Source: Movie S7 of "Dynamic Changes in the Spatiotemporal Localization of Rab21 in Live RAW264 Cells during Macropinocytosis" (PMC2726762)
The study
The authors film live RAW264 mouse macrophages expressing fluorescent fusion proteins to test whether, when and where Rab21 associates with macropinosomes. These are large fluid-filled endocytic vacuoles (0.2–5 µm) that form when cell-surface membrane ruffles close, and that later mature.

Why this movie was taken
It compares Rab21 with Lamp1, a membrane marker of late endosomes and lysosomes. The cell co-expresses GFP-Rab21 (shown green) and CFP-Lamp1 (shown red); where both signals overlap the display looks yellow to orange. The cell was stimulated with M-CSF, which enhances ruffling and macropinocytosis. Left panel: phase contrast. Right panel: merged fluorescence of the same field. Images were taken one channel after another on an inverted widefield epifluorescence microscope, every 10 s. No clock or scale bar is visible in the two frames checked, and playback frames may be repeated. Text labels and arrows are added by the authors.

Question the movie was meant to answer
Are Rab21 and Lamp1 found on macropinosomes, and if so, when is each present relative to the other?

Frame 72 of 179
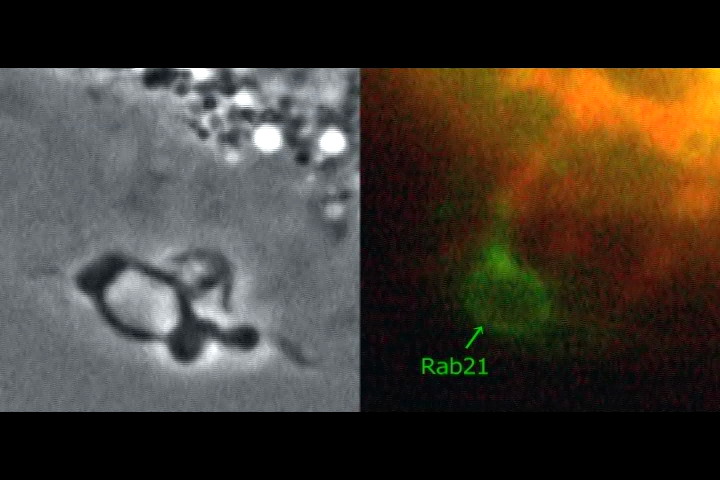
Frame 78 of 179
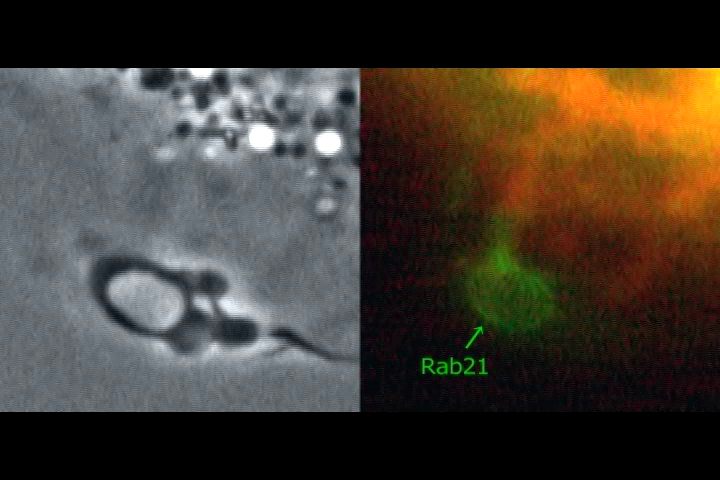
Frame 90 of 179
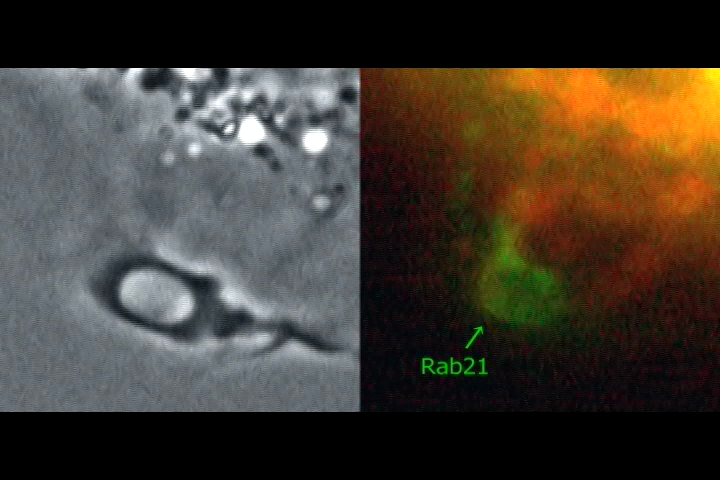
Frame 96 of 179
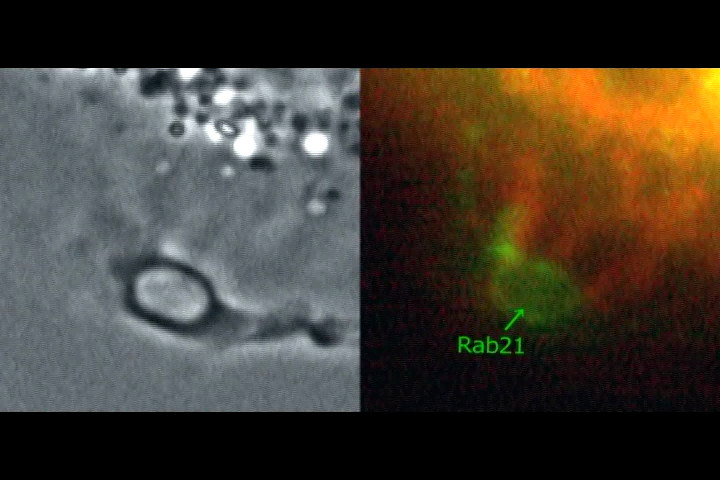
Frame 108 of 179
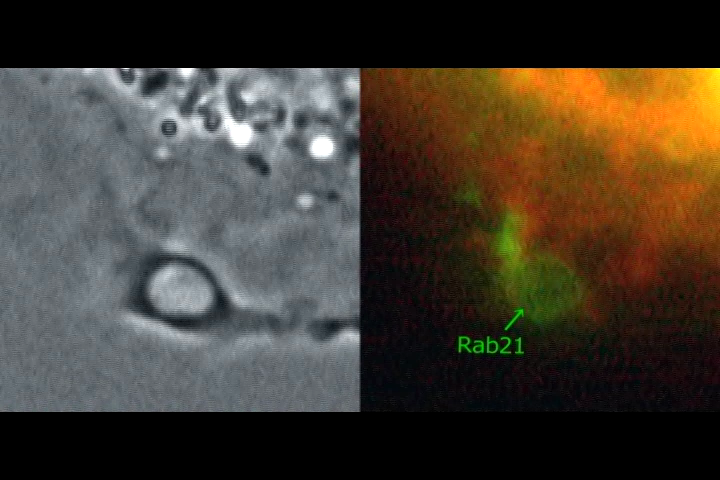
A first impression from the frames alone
Macropinosome swings around a nearly stationary Rab21 hub, then separates as the hub dims. SEEN: The Rab21 concentration that starts at the inward pole of the cup stays almost in place for about 100 frames. The vacuole starts on its outer side, passes beside it (138-150) and ends up on the side toward the cell body (156-168). Read by eye from the contact sheets, the centre-to-centre spacing stays roughly constant (about 33-44 display pixels) through this arc of roughly a quarter turn or more. It then widens clearly at 174, just as the patch loses more than half its signal. The notes took the vacuole sliding past as evidence against attachment. A near-constant spacing during the swing instead fits a flexible tether or pivot. INFERENCE: The hub could be a Rab21 recycling tubule or vesicle cluster anchored to cytoskeleton, with release at 174 ending Rab21 retrieval. A vacuole passing an unrelated fixed endosome cluster remains possible. Widefield focus, registration between channels and possible skipped images limit the geometry.

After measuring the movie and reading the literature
Rab21 tail left behind as fluid vacuole passes
In one filmed event, a bright tail of Rab21 at the inner end of a newly swallowed fluid vacuole stayed almost in place while the vacuole moved past it and then faded; the path does not show that the vacuole swings on a tether.

The tests that would prove a tether or shedding (3D imaging, bleaching, cutting, a matched unrelated spot) could not be run. What follows rests on one event in one cell.

As this macrophage closes a large fluid vacuole, Rab21 is not spread evenly. A bright mass sits at the inward pole from frame 54, with a faint strand toward the cell body. It becomes a rod beside the vacuole, several times brighter than the ring, then a compact patch. This part of the first reader's observation is real.

The movie is a shortened record of about 30 images. Fig. 7's time labels imply about two missing images between frames 78 and 174.

The patch moves inward until about frame 117, then shifts only about 10 px by 171 while the vacuole travels 84 px. The vacuole's bearing turns by nearly 90 degrees. Spacing is 52.7 +/- 1.9 px by one tracker, but an independent tracker gives 62 falling to 52 and rising to 61 px.

That does not establish a pivot. The path is close to straight (107 px long, 102 px net), and a straight path grazing the patch predicts 66-48-62 px. A circle fits better with a moving hub, a line with a fixed hub. After passing, the vacuole continues away. Contact alone would give similar spacing. Dimming begins before the final separation (103, 81, 81, 62, 32).

Other evidence is mixed. In S6 an inward tail with Rab7 and weaker Rab21 accompanies a vacuole that moves past it, but the separated spot is visible in Rab7, not clearly in Rab21. S4 shows no comparable tail; S1, S2 and S5 cannot test it. So the Rab21 version repeats in 0 of 5. In S7 a Lamp1 ring is already fitted at 117-147, while the hub is bright, and the fall in green ring contrast is weak, so the hub cannot be called the route by which Rab21 leaves before Lamp1 arrives.

The best reading is a Rab21-rich tubule or vesicle cluster at the inward pole, passed and left behind. Continuity, anchoring and retrieval are untested. The paper's figures show such tails without comment, and its model omits them. Departing macropinosome tubules are known for SNX5 and tubulating subdomains for retromer-linked markers. What remains new is one Rab21-rich example passed by its own vacuole; the swing is not demonstrated.

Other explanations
1. Flexible tether or pivot, released at the end (about 15%). For: constant radius fits better than a line relative to the moving centroid (rms 1.9 vs 4.4 px; 3.0 vs 4.1 px). Against: with a fixed hub the order reverses (5.4 vs 3.3 px). The hub window can be pulled toward the ring rim. The vacuole keeps moving outward (x 198 -> 216) after passing level with the hub. Free-circle centres for 105-171 and 117-171 miss the hub by 11-28 px. Dimming precedes the widening.
2. Unrelated endosome cluster that the vacuole passes (about 20%). For: near-straight path, little hub motion, no matched control. Against: the patch begins on the cup's inward pole, contiguous with the ring rim; S6 has a similarly placed tail.
3. Focus, thickness or channel artefact for the bright patch (about 5%). Against: contrast several-fold above the ring over many images, no hub-shaped red peak, and no GFP/CFP cross-detection by the paper. Focus or dropped images could exaggerate the last dimming step.

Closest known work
Nearest: PMC2576169 (opened at passages): SNX5 tubules extend and depart from new macropinosomes, which then become Rab7-positive; it cites Kerr 2006, not opened. Same: a tail that separates during maturation. What is left as new: a Rab21-rich tail, nearly stationary while its vacuole passes, in one event.
PMC4179697 (opened at passages): review saying loss of SNX5 tubules is thought to promote maturation; gives Rab21 timing, no Rab21 tail in passages read.
PMC8325962 (opened at passages): JIP4/Phafin2/retromer tubulating subdomains on macropinosomes; no Rab21 in passages read.
PMC8203412 (opened at passages): Rab10 tubules from cups in RAW264 cells, negative for Rab5, Rab7 and Lamp1; a distinct route.
PMC12162657 (abstract opening only): Rab21 interacts with EEA1; fits an early-endosome identity.

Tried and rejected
First phase segmentation mis-tracked the vacuole at 57-87; those values were dropped and a windowed tracker used. Positions at 75-99 are less secure, so the pivot test uses 105-171. The contour tracker lost the hub at 177. Some ring fits failed. A phase-bright granule near the hub was considered as its correlate, but by 177 it lies away from the dim Rab21 site. Line-versus-circle fitting was tracker-dependent and is not used to claim a pivot. An earlier draft placed abandonment before strong Lamp1; ring fits speak against that order and it was removed. No matched control (vacuole passing an unrelated Rab21 spot) was measured. S6 spacing was not measured.

